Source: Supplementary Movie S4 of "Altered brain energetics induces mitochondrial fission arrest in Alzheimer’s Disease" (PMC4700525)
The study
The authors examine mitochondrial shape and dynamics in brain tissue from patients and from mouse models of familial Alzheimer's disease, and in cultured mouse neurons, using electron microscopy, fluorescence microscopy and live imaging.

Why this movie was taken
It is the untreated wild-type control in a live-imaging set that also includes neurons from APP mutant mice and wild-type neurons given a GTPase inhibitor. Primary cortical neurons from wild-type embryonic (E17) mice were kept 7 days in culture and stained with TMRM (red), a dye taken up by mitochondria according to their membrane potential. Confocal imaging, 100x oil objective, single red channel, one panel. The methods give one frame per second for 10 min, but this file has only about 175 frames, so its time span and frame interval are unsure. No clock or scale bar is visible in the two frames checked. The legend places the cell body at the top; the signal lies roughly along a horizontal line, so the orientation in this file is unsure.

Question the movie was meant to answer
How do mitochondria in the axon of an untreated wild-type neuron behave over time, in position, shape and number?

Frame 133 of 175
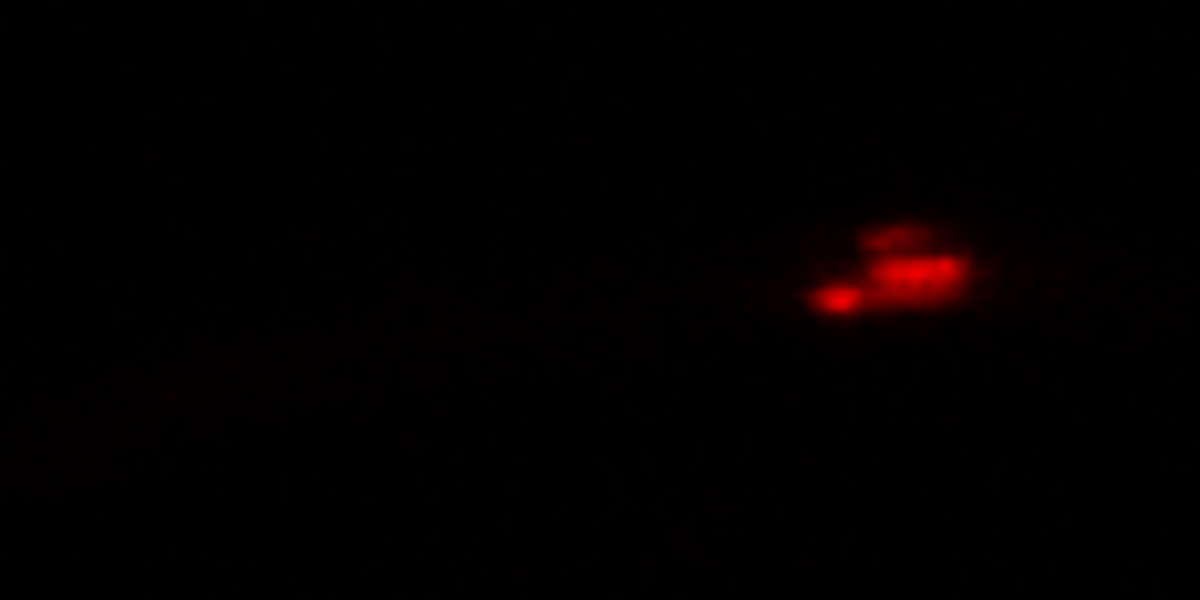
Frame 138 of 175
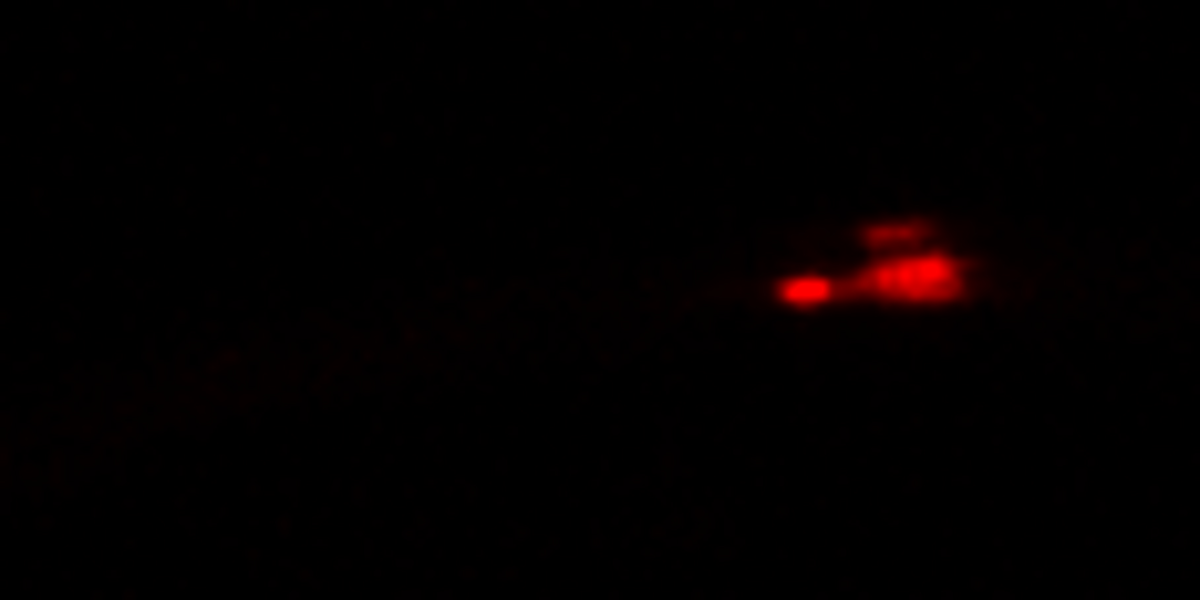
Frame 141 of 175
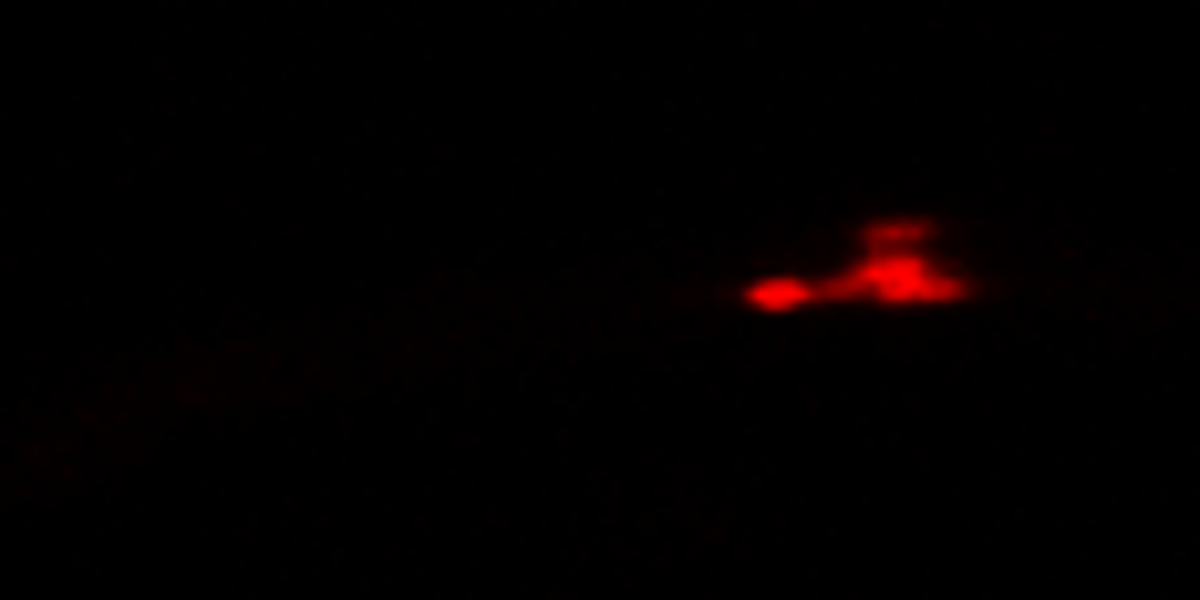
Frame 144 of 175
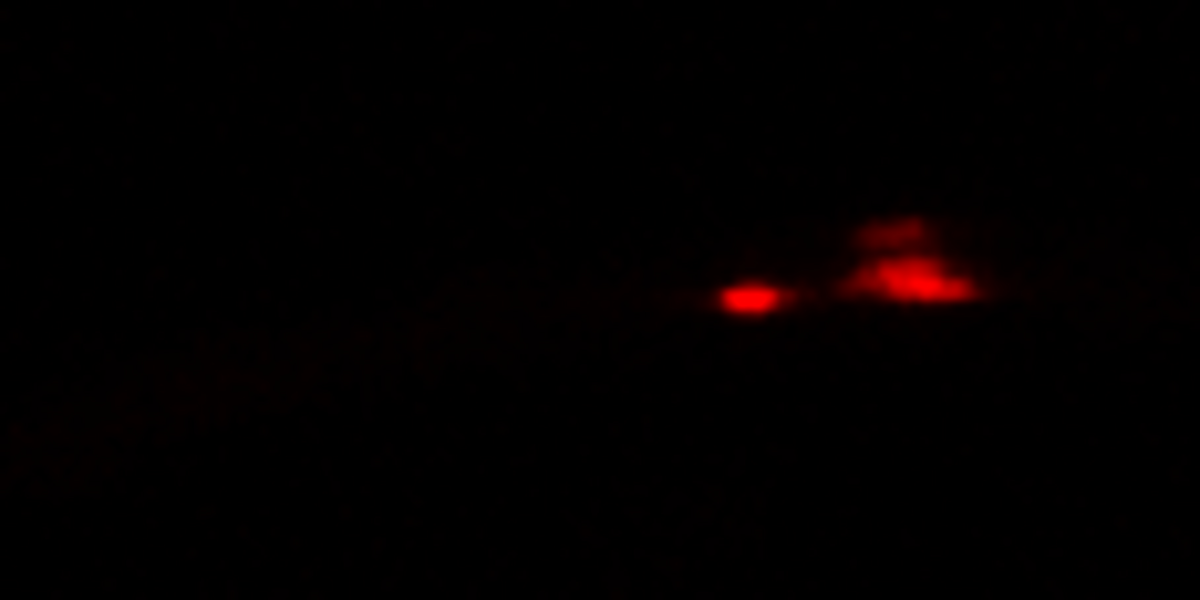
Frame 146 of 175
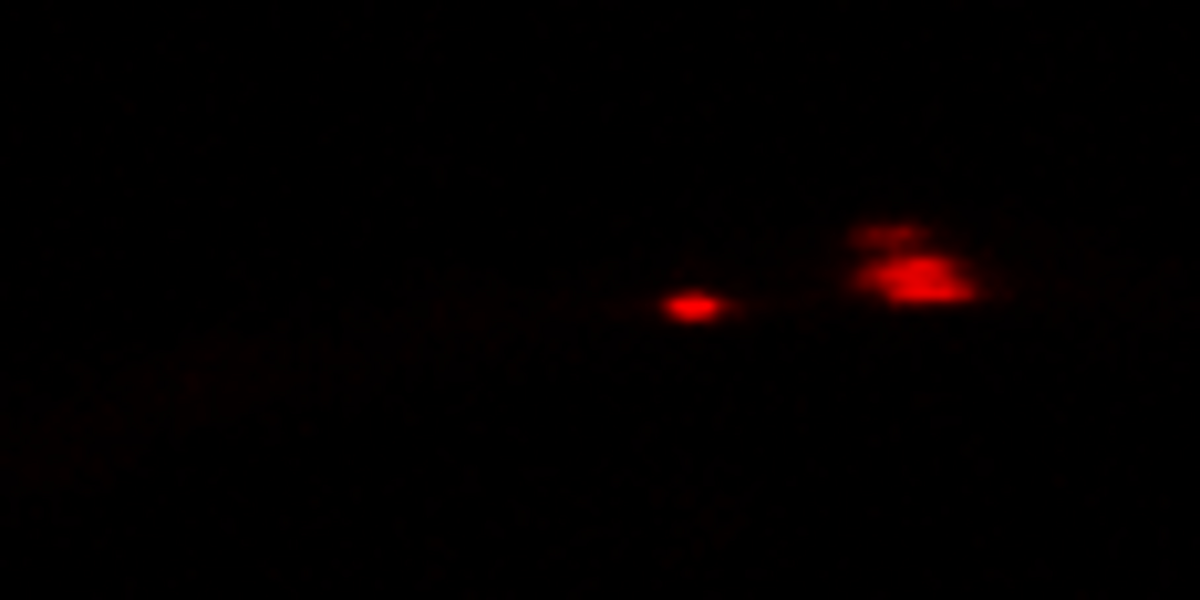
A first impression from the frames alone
The departing bulb tows the nearer parked mitochondrion, which recoils when the neck vanishes, so the neck may run to the neighbour and not only to the traveller's own rear. Seen: the bulb pulls out a thin neck from 133. By 140-141 the neck slopes into the parked rod. That rod's far end is drawn toward the bulb, while the strip presumed to be the traveller's rear stays behind and protrudes alone. At 144 the neck signal disappears, the bulb jumps forward and the rod springs back, returning to place by about 151. The second parked rod is not towed in step. Inference: an elastic membrane link under motor tension joined the bulb to the parked organelle. This could be fusion during the long stall followed by fission at a new place (partner exchange), or simple fission of the traveller with a sticky contact to its neighbour. Established: motors can pull mitochondrial tubules and Drp1 can cut them; neither is labelled here.

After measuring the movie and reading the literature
A departing mitochondrion tows its parked neighbour, which springs back
In one recorded event, a mitochondrion leaving a cluster in a nerve fibre pulled out a thin thread while a parked neighbour shifted after it, and in the very frame the thread faded the neighbour sprang about halfway back.

Two limits come first. This is one event, and the full sequence appears in 0 of the 2 other live movies opened. And membrane continuity, the heart of the proposed mechanism, cannot be tested with TMRM.

In this wild-type axon a travelling mitochondrion stalls beside two parked ones and later sends off a bright bulb on a thin neck. The first reader said the bulb tows the nearer parked rod, which springs back when the neck vanishes. The pixels confirm the movement. The rod's far end had stayed at 975±4.7 px for 69 frames; from about frame 137 it shifts to 921 px, jumps back 21 px in the single step to 144, and reaches 961 by 149. In that step the neck signal falls about fourfold and the bulb goes from about 8 to 20 or more px per frame. The second parked rod does not recoil and the strip is not towed. A fit by row shows the rod leaving column 940 and returning while the strip stays, so drift or focus is not the cause.

Some measurements weaken the reading. The rod's near end moved only about 10 px, so the rod shortened and was not carried rigidly. Positions correlate strongly, but so do slow drifts of the second rod; frame-to-frame steps correlate only modestly. The bulb later stalls and reverses with no neck, so its speed-up alone is not proof of released load. Tow begins after the neck has already lengthened, later than first stated.

The neck rises from the bulb's row toward the rod and the broken stub withdraws toward the rod's row. Overlap with the strip leaves attachment likely but unproven.

A load-bearing link to the rod is the best explanation (85%). Whether it was a tubule made by fusion (30%), a sticky contact beside ordinary fission of the traveller (40%), or a branched fused organelle (15%) is undecided.

In S6 a bridge breaks without moving the neighbour, which speaks against generality. In S5 a parked mitochondrion is carried and partly rebounds, but moves before visible contact.

Fig 6a of the paper shows this event as rapid control fission of a parental organelle; the passages read mention no tow or recoil. Tubules breaking under tension and moving mitochondria joining parked ones in axons are known. What remains is one measured case of a neighbour recoiling at the break, and a caution that this 'fission' may involve a neighbour.

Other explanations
1. Fission of the traveller into bulb and strip, with a sticky or tethered contact to the rod: 40%. For: a strip at the traveller's former row remains after 144; S5 and S6 show passing and parked mitochondria in contact. Against: the neck rises off the strip's row toward the rod and the strip is not towed.
2. Fusion with the rod, then scission at a new place (partner exchange): 30%. For: neck direction, stub returning to the rod's row, apparent merging near x=880-900 at frame 94. Against: no mixing marker; overlap.
3. All fused into one branched organelle, one arm cut: 15%. For: bright merging. Against: rod and strip are separate rows again after 147.
4. Rod reshapes, tilts or moves by its own motors by coincidence: 10%. For: rod shortens; strip row brightens; modest stepwise correlation. Against: recoil in the very frame the neck fades.
5. Drift, focus, threshold or saturation artefact: 5%. Against: neighbouring objects behave differently, three thresholds agree, no duplicates.

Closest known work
Nearest opened: PMC10998583 (passages). Same: a pulled thin mitochondrial tubule that breaks under tensile force, or retracts, or reaches and fuses with another mitochondrion. Differs: cell lines; the passages read describe no parked axonal neighbour displaced and rebounding at the break.
PMC4705540 (opened, passages): in Drosophila axons 27 of 35 fusion and fission events were between stationary and moving mitochondria. Same: moving and parked partners join and part. Differs: no displacement or recoil in passages read.
PMC4798454 (opened, short abstract): cortical neurons, one in 14 contacts fuses, fission typically follows fusion.
PMC9626967 (opened, passages): review, summarises kiss-and-run.
PMC2771091 (Liu 2009, kiss-and-run): tried, not available; a possible precedent.
Not opened, abstracts only: PMC7478960, PMC5679753, PMC13131547.
What is left as new: one measured instance of an axonal neighbour shifted and partly recoiling as a departing bulb's neck disappears.

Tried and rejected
Drift, focus change and duplicated frames as causes. Neck running only to the strip: disfavoured by the row of the neck and stub, not excluded because of overlap. S6 as a repeat: rejected, neighbour unmoved. S5 as a clean repeat: rejected, motion starts before visible contact. Brightness as a mass budget for which organelle lost material: unusable, since focus and brightness vary and pixels saturate. Position correlation r=0.97 as proof of coupling: dropped, because the still second rod gives 0.78 by drift.

